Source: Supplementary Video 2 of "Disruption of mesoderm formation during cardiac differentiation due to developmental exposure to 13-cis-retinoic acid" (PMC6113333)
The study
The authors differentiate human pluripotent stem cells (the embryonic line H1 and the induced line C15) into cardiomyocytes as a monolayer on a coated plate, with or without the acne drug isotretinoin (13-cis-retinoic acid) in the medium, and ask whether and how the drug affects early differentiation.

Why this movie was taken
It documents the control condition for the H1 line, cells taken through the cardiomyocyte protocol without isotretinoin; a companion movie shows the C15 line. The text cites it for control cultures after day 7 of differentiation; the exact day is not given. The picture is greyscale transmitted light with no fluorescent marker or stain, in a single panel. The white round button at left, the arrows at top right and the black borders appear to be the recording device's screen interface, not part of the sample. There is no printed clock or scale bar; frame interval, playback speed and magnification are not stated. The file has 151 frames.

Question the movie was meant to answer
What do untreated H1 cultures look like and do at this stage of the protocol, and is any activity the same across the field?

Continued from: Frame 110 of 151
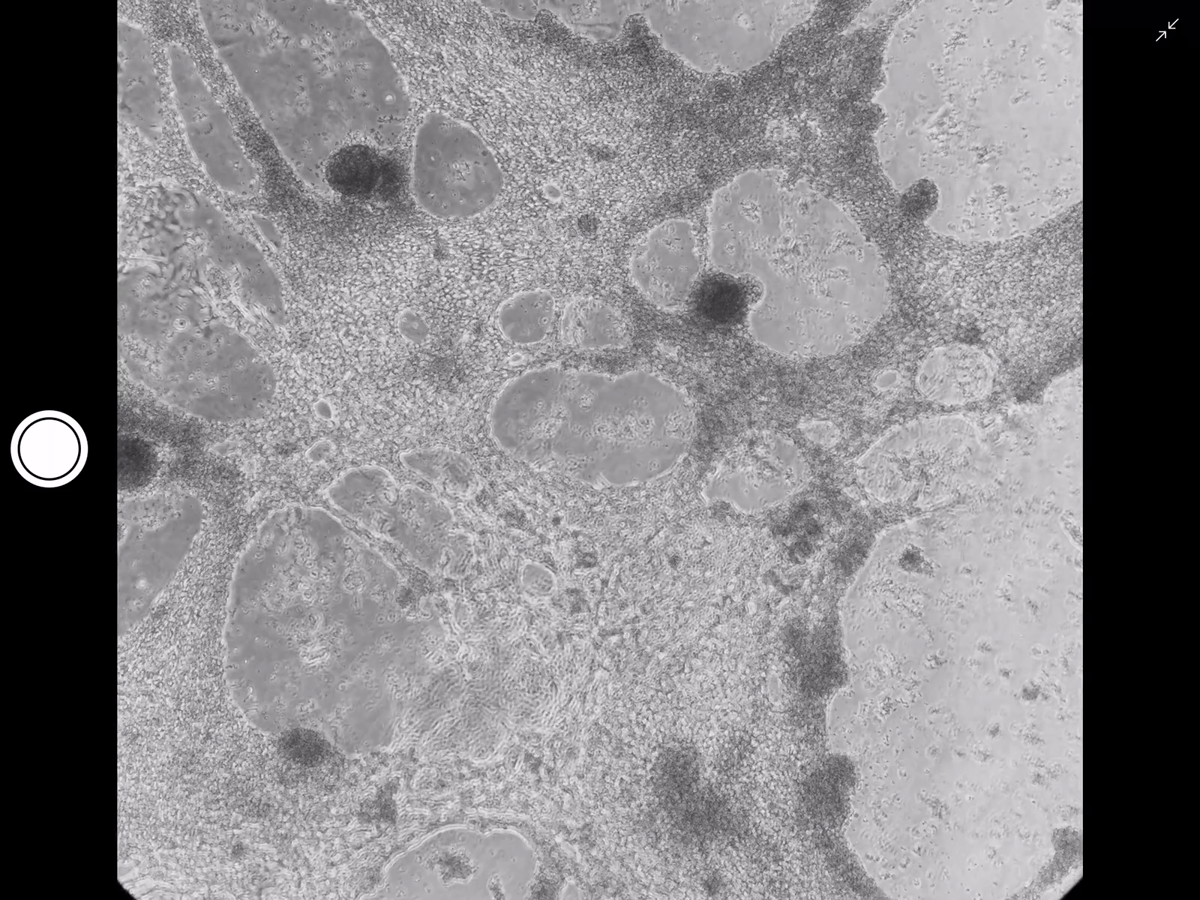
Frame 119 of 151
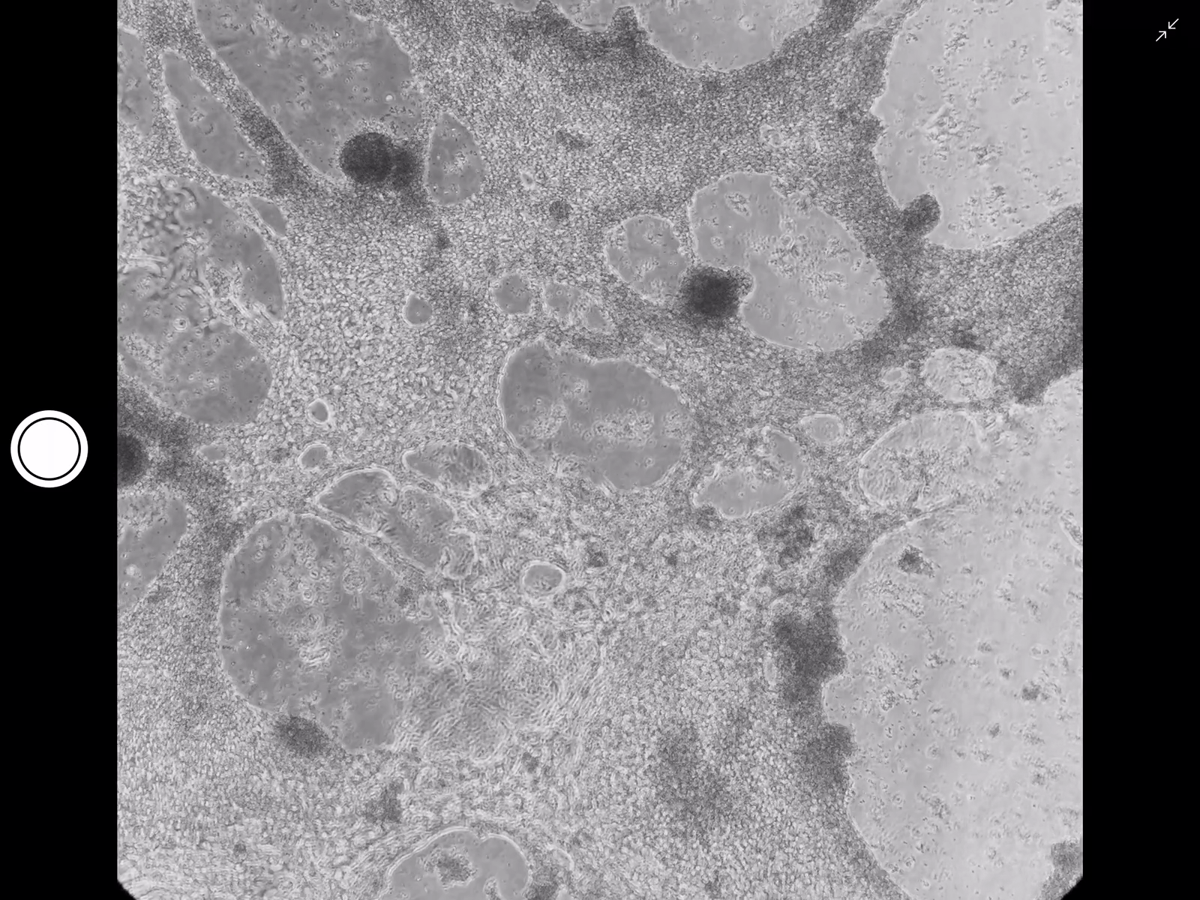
A sixth impulse enters the right-hand bridge on schedule as the upper right relaxes. The squeezed lobe beside the central knob reopens, and late-relaxing tissue right of the central gap lightens mostly from frame 115. Along the right-hand bridge, cells bunch up and darken from the outer end, at about frame 110, to the inner end, at about frame 115, and the right rim of the gap beside the central knob darkens by frame 119. The small knob is drawn along.

The gap beside the upper-left knob narrows as the knob moves toward it. The central gap gains height mainly at its upper-left end, probably because that rim is pulled toward this second contracting region while its right end is released later.

The lower-right clumps darken in turn, the upper at about frame 110 and the lower by about frame 117, while the broad patch beside them, still relaxing from the beat before, lightens. The patch is unlikely to start their inward movement. The order down the gap edge instead fits an impulse that left the bridge about a beat earlier, so the clumps look like a stage on its path rather than a pacemaker site.

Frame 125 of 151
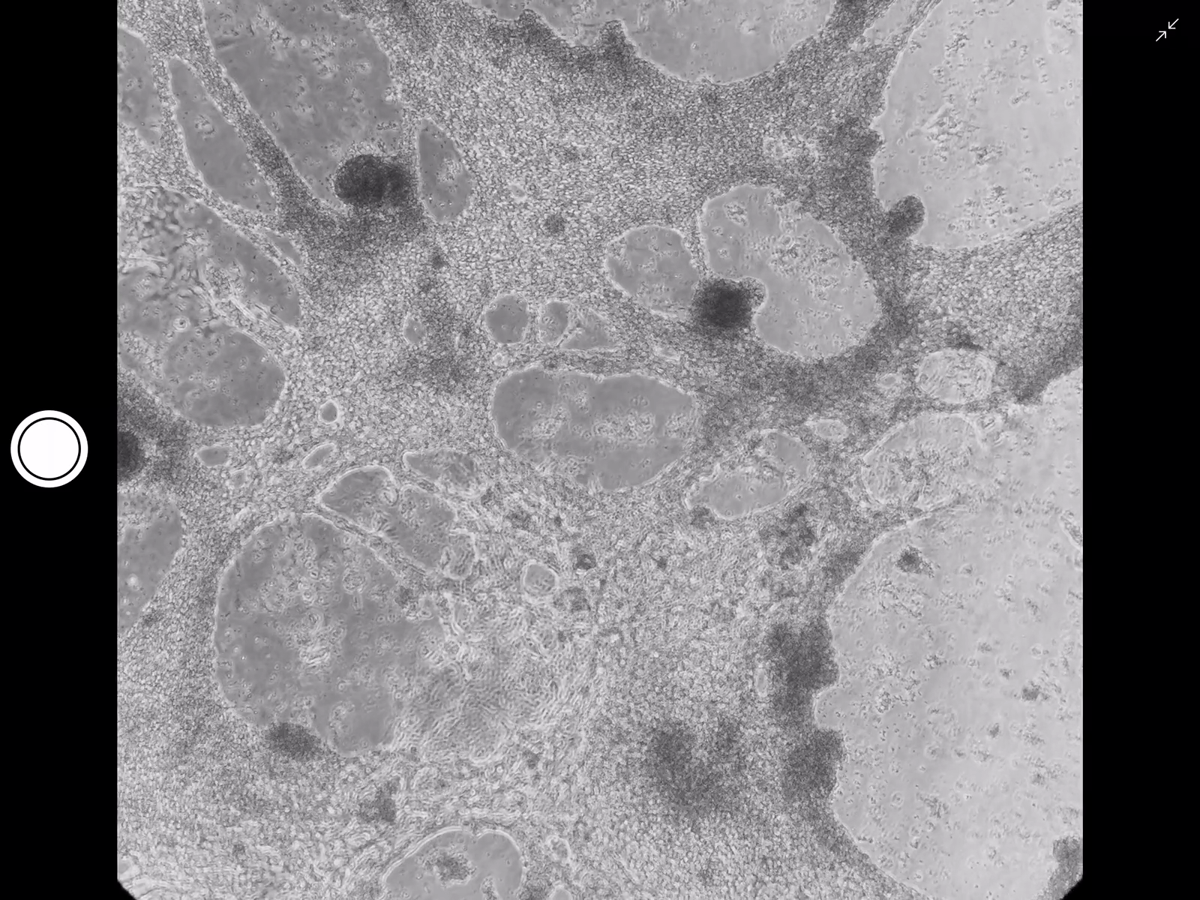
The middle of the sheet starts its sixth contraction on schedule, about 23 frames after the fifth. Cells left of the small gaps bunch and darken first, clearly by frame 121, while the upper-left knob and the central gap's upper rim have barely begun to descend; both then move steadily through frame 125. Because local thickening leads the larger displacement, this patch is probably shortening under its own sarcomeres and pulling its neighbours, rather than being compressed by them.

Tissue right of the central gap darkens later, mostly from frame 123, as shortening arrives from the right-hand bridge, and the gap flattens and widens between the two. The broad lower-right patch thickens again, just after the neighbouring clumps. The right-hand bridge meanwhile lightens as its cells relax, so the handover without a field-wide pause persists.

Across six contractions the sheet is regular in time but not synchronous in space, as expected of coupled cardiomyocytes with slow conduction. Each impulse takes longer to cross the field than the interval between beats, so one probably reaches the left of the middle while the next is already passing its right side. Motion does not show what generates the train.

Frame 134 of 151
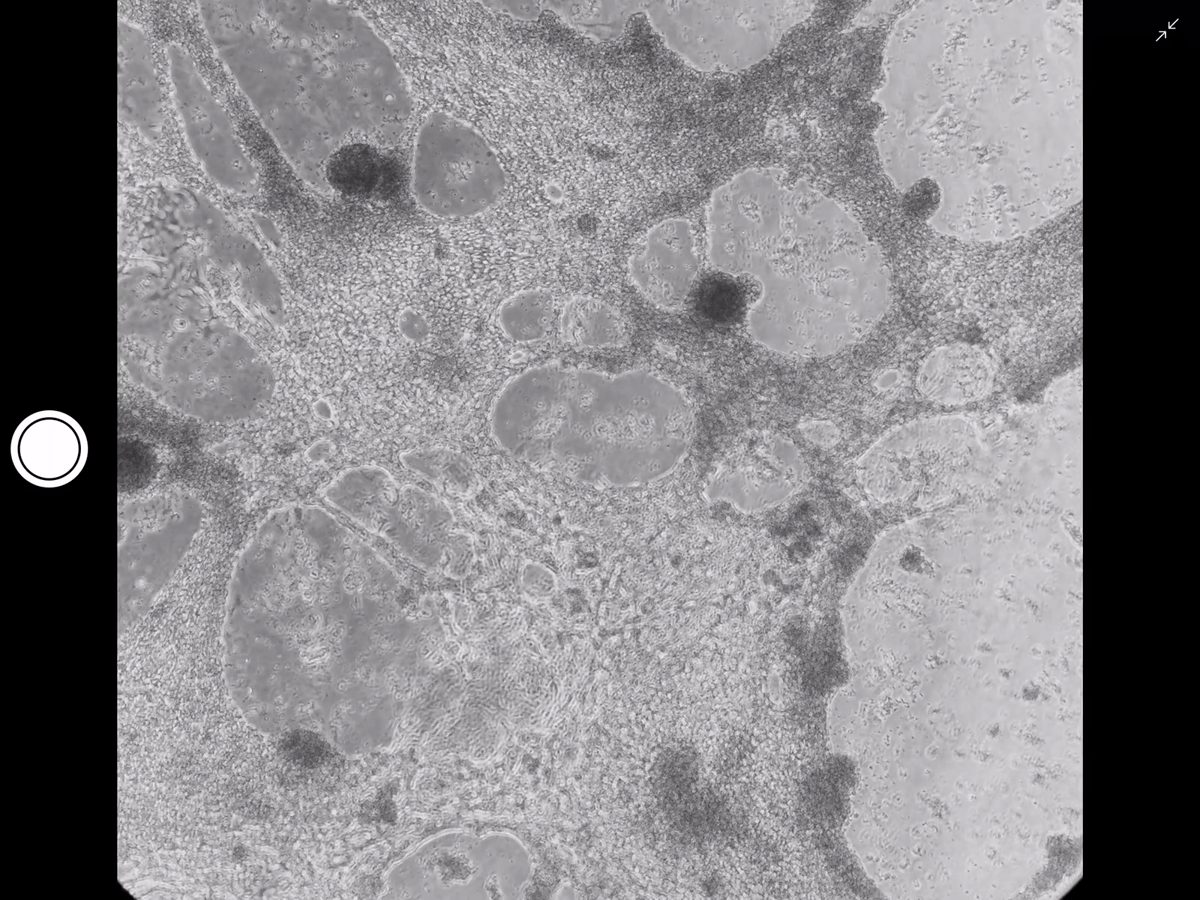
The upper right takes its sixth turn on schedule, about 23 frames after its equivalent stage in the last cycle. Its shortening overlaps the middle's contraction as before: cells in the bridge beneath the uppermost gap are already squeezing the left lobe beside the central knob by frame 129, while the upper-left knob recoils mostly after that. The gap beside that knob is pulled open, the small gaps above the central one reopen, tissue to their right stays dark, and the left margin thickens and extends inward.

The lower-right clumps swing outward mainly after frame 131, thinning along with the broad patch beside them. Meanwhile the upper end of that gap's edge, toward the right-hand bridge, becomes darker from about frame 126. Cells there are probably starting to shorten and drawing on the relaxing clumps, although passive bunching is possible. The bridge's inner end and the tissue between darkened before this edge did, so it is probably a downward limb of the same impulse that has just reached the upper right.

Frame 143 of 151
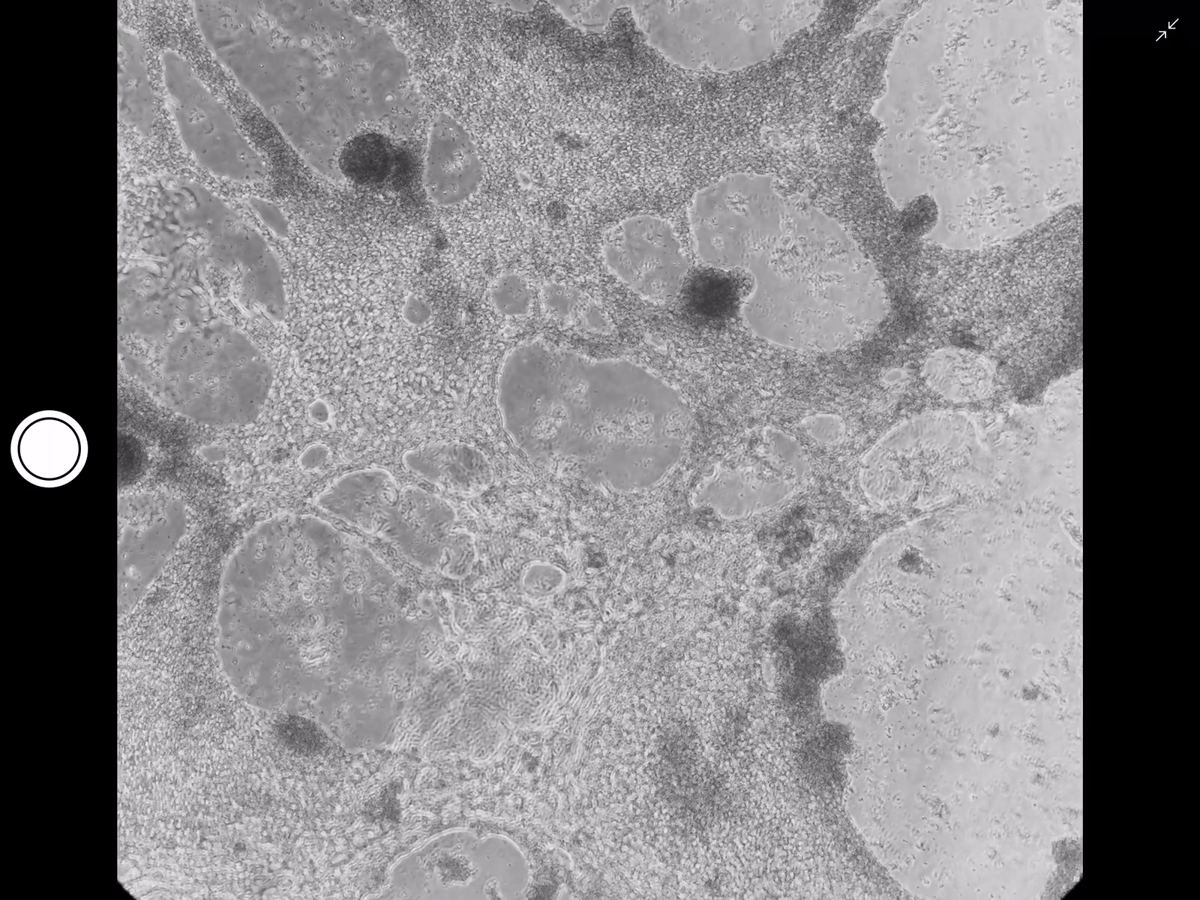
The seventh impulse enters the right-hand bridge on schedule, about 23 frames after the sixth. The upper right and the late-relaxing tissue beside the central gap let go first: the squeezed lobe beside the central knob reopens and that tissue lightens, largely by frame 139. The right-hand bridge darkens from its outer end, at about frame 134, to its inner end, at about frame 138, and draws its small knob along. By frame 143 the darkening also curves around the lower-right rim of the gap beside the central knob, so shortening probably spreads along the bridge and onto that rim.

The gap beside the upper-left knob narrows over the same frames, mainly after frame 137, as the knob moves toward it, so these two separated regions again contract nearly together, probably on successive impulses.

Along the lower-right gap, the upper edge that was dark at frame 134 thins while the clumps below darken and move inward, the lower one by about frame 141. The band of shortening has thus moved down the edge, away from the bridge, as expected of the previous impulse continuing outward; its movement argues against these clumps as the origin of the beat.

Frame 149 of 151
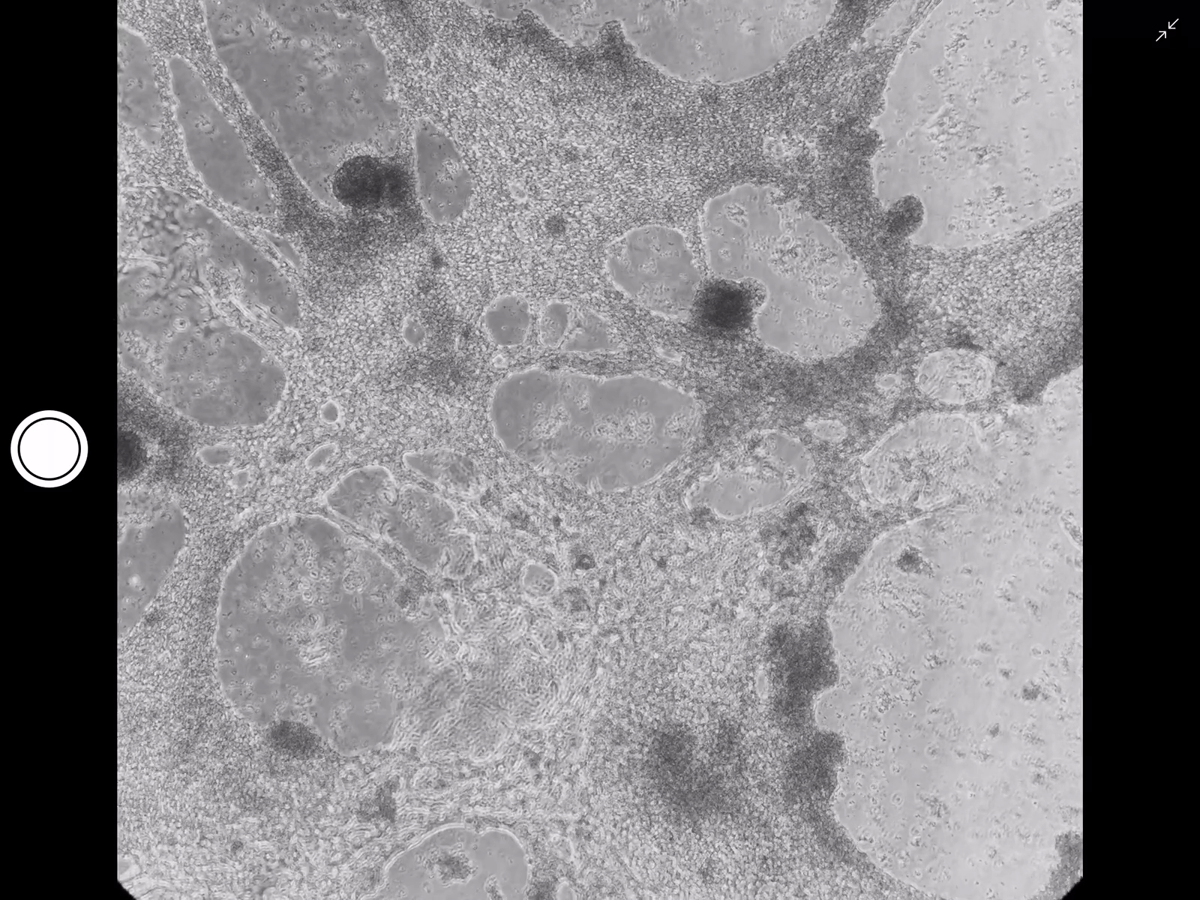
The middle of the sheet begins its seventh contraction on schedule, about 24 frames after the sixth. Cells left of the small gaps bunch and darken by frame 145, while the upper-left knob descends steadily and the left-hand gaps shift inward. The central gap flattens and widens, the broad lower-right patch thickens, and the right-hand bridge lightens as it relaxes.

Tissue right of the central gap again darkens late, mainly from frame 147. It forms a dark band continuous with the rim below the central knob's gap, where shortening had already spread from the bridge, so activation reaches this tissue from the right. The left side, active a few frames earlier, is separated from it by a strip that has not yet darkened and is probably finishing the previous impulse.

The untreated sheet thus shows sustained activity with one shared rhythm but staggered regional timing, while the aligned swirls barely move. Coupled cardiomyocytes with slow conduction explain this best. Finding the source, a pacemaker or re-entry beyond this field, would need calcium or voltage imaging over a wider area.

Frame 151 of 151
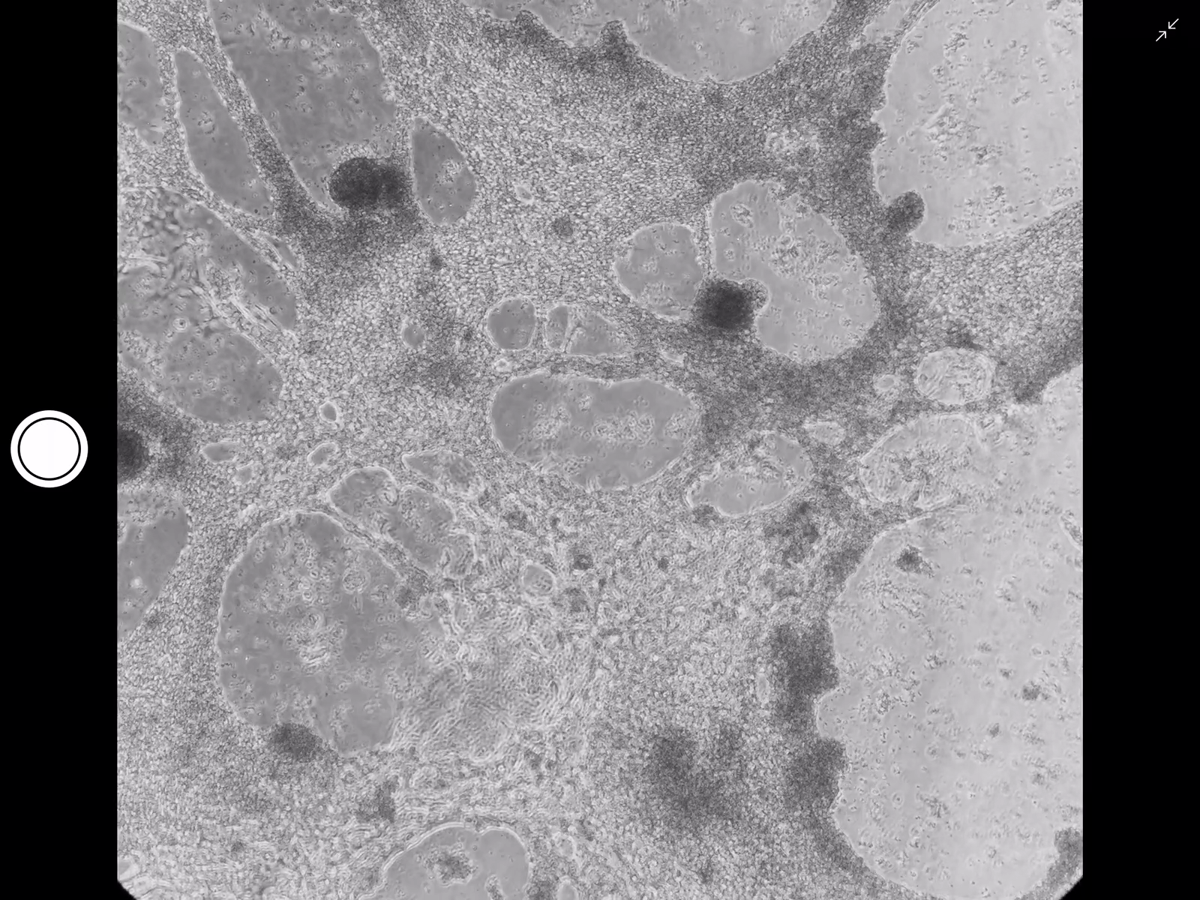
The upper right starts its seventh contraction, and the recording ends as the impulse is still crossing the sheet. Tissue left of the central knob is drawn toward the upper-right bridge, which begins to compress the knob's left lobe, stretch the gap beside the upper-left knob and spread the small gaps above the central one. The upper-left knob has stopped descending, while tissue right of the central gap and the broad lower-right patch stay dark. The upper right therefore pulls before the middle has fully relaxed, as in earlier cycles. The left margin has not visibly thickened yet, consistent with its later place in the sequence.

Activity in this control is shared in rhythm but not simultaneous across the field. Coupled cardiomyocytes remain the best explanation. The movie shows shortening entering by the right-hand bridge and spreading leftward and downward, but it cannot identify the cells by marker or show what starts each beat.

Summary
The untreated H1 cells form a perforated, cohesive sheet that contracts rhythmically without stimulation by the operator. Most likely, coupled immature cardiomyocytes depolarise, calcium drives their sarcomeres, and junctions pass both current and force to neighbours; no marker confirms this here.

Each cycle lasts 23.4 frames, and the timing of each well-tracked region varies by only a fraction of a frame between beats. Shortening enters along the right-hand bridge from the edge of the field (about frames 17, 40, 63, 87, 110, 134). At the bridge's inner end it splits. One limb climbs the right rim of the gap beside the central knob to the upper right, about 16 frames later; one runs leftward below that gap and above the central gap; a third moves down the edge of the lower-right gap to the clumps and broad patch. The left of the middle follows about 31 frames after the bridge, longer than one cycle. The middle therefore appears to lead each beat (7, 31, 55, 78, 102, 125, 149), but its left side probably carries the previous impulse. Neighbouring contractions overlap, so the field never appears wholly at rest.

Frames 1 and 119, about five cycles apart, show nearly the same gap shapes and knob positions. The tissue therefore deforms elastically and recovers, with little net retraction or remodelling over the recording.

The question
Untreated H1 cultures at this stage form dense cellular bridges and thickened cords around rounded gaps, and much of the sheet beats spontaneously. The movie answers this part clearly. Activity shares one rhythm but is not simultaneous: it crosses the sheet as travelling waves of shortening. When the middle shortens, the right-hand bridge relaxes (31, 55, 78, 102), and their roles reverse later in each cycle (49, 72, 96, 119). The aligned swirls barely move.

The movie only partly explains this pattern. Passive pull can distort local motion; in other monolayers on rigid plates, contraction traces were multiphasic although action potentials were identical [PMC9299844]. The source lies at or beyond the field edge. Beat rate in real time, exact day, cardiomyocyte fraction and any isotretinoin effect cannot be judged from this control alone.

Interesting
1. The wave takes the same time, about 25 frames, to pass the gap beside the central knob on either side, so it splits and rejoins and does not circle that gap. I am fairly sure of this. What drives the train is open: a pacemaker, or re-entry outside the field, which arises spontaneously in rings of human stem-cell-derived cardiomyocytes [PMC7070090]. Wide-field voltage or calcium mapping, then cutting the right-hand bridge, would test it: the tissue to its left should stop or adopt a new rhythm.

2. Tissue next to the upper-left knob contracts almost together with the distant right-hand bridge (72, 96, 119, 143). Darkening spreads to it leftward from the upper right, so the two sites probably carry successive waves one beat apart; passive pull may add to the motion. I am moderately sure. Calcium imaging with a myosin inhibitor such as blebbistatin would remove the pull and show local activation.

3. The swirls hardly move beside beating tissue. They could be stromal cells, immature muscle or strongly anchored cardiomyocytes; I am sure of the low motion, not the identity. Staining for cardiac troponin T, vimentin and connexin 43, with calcium imaging, would distinguish these.

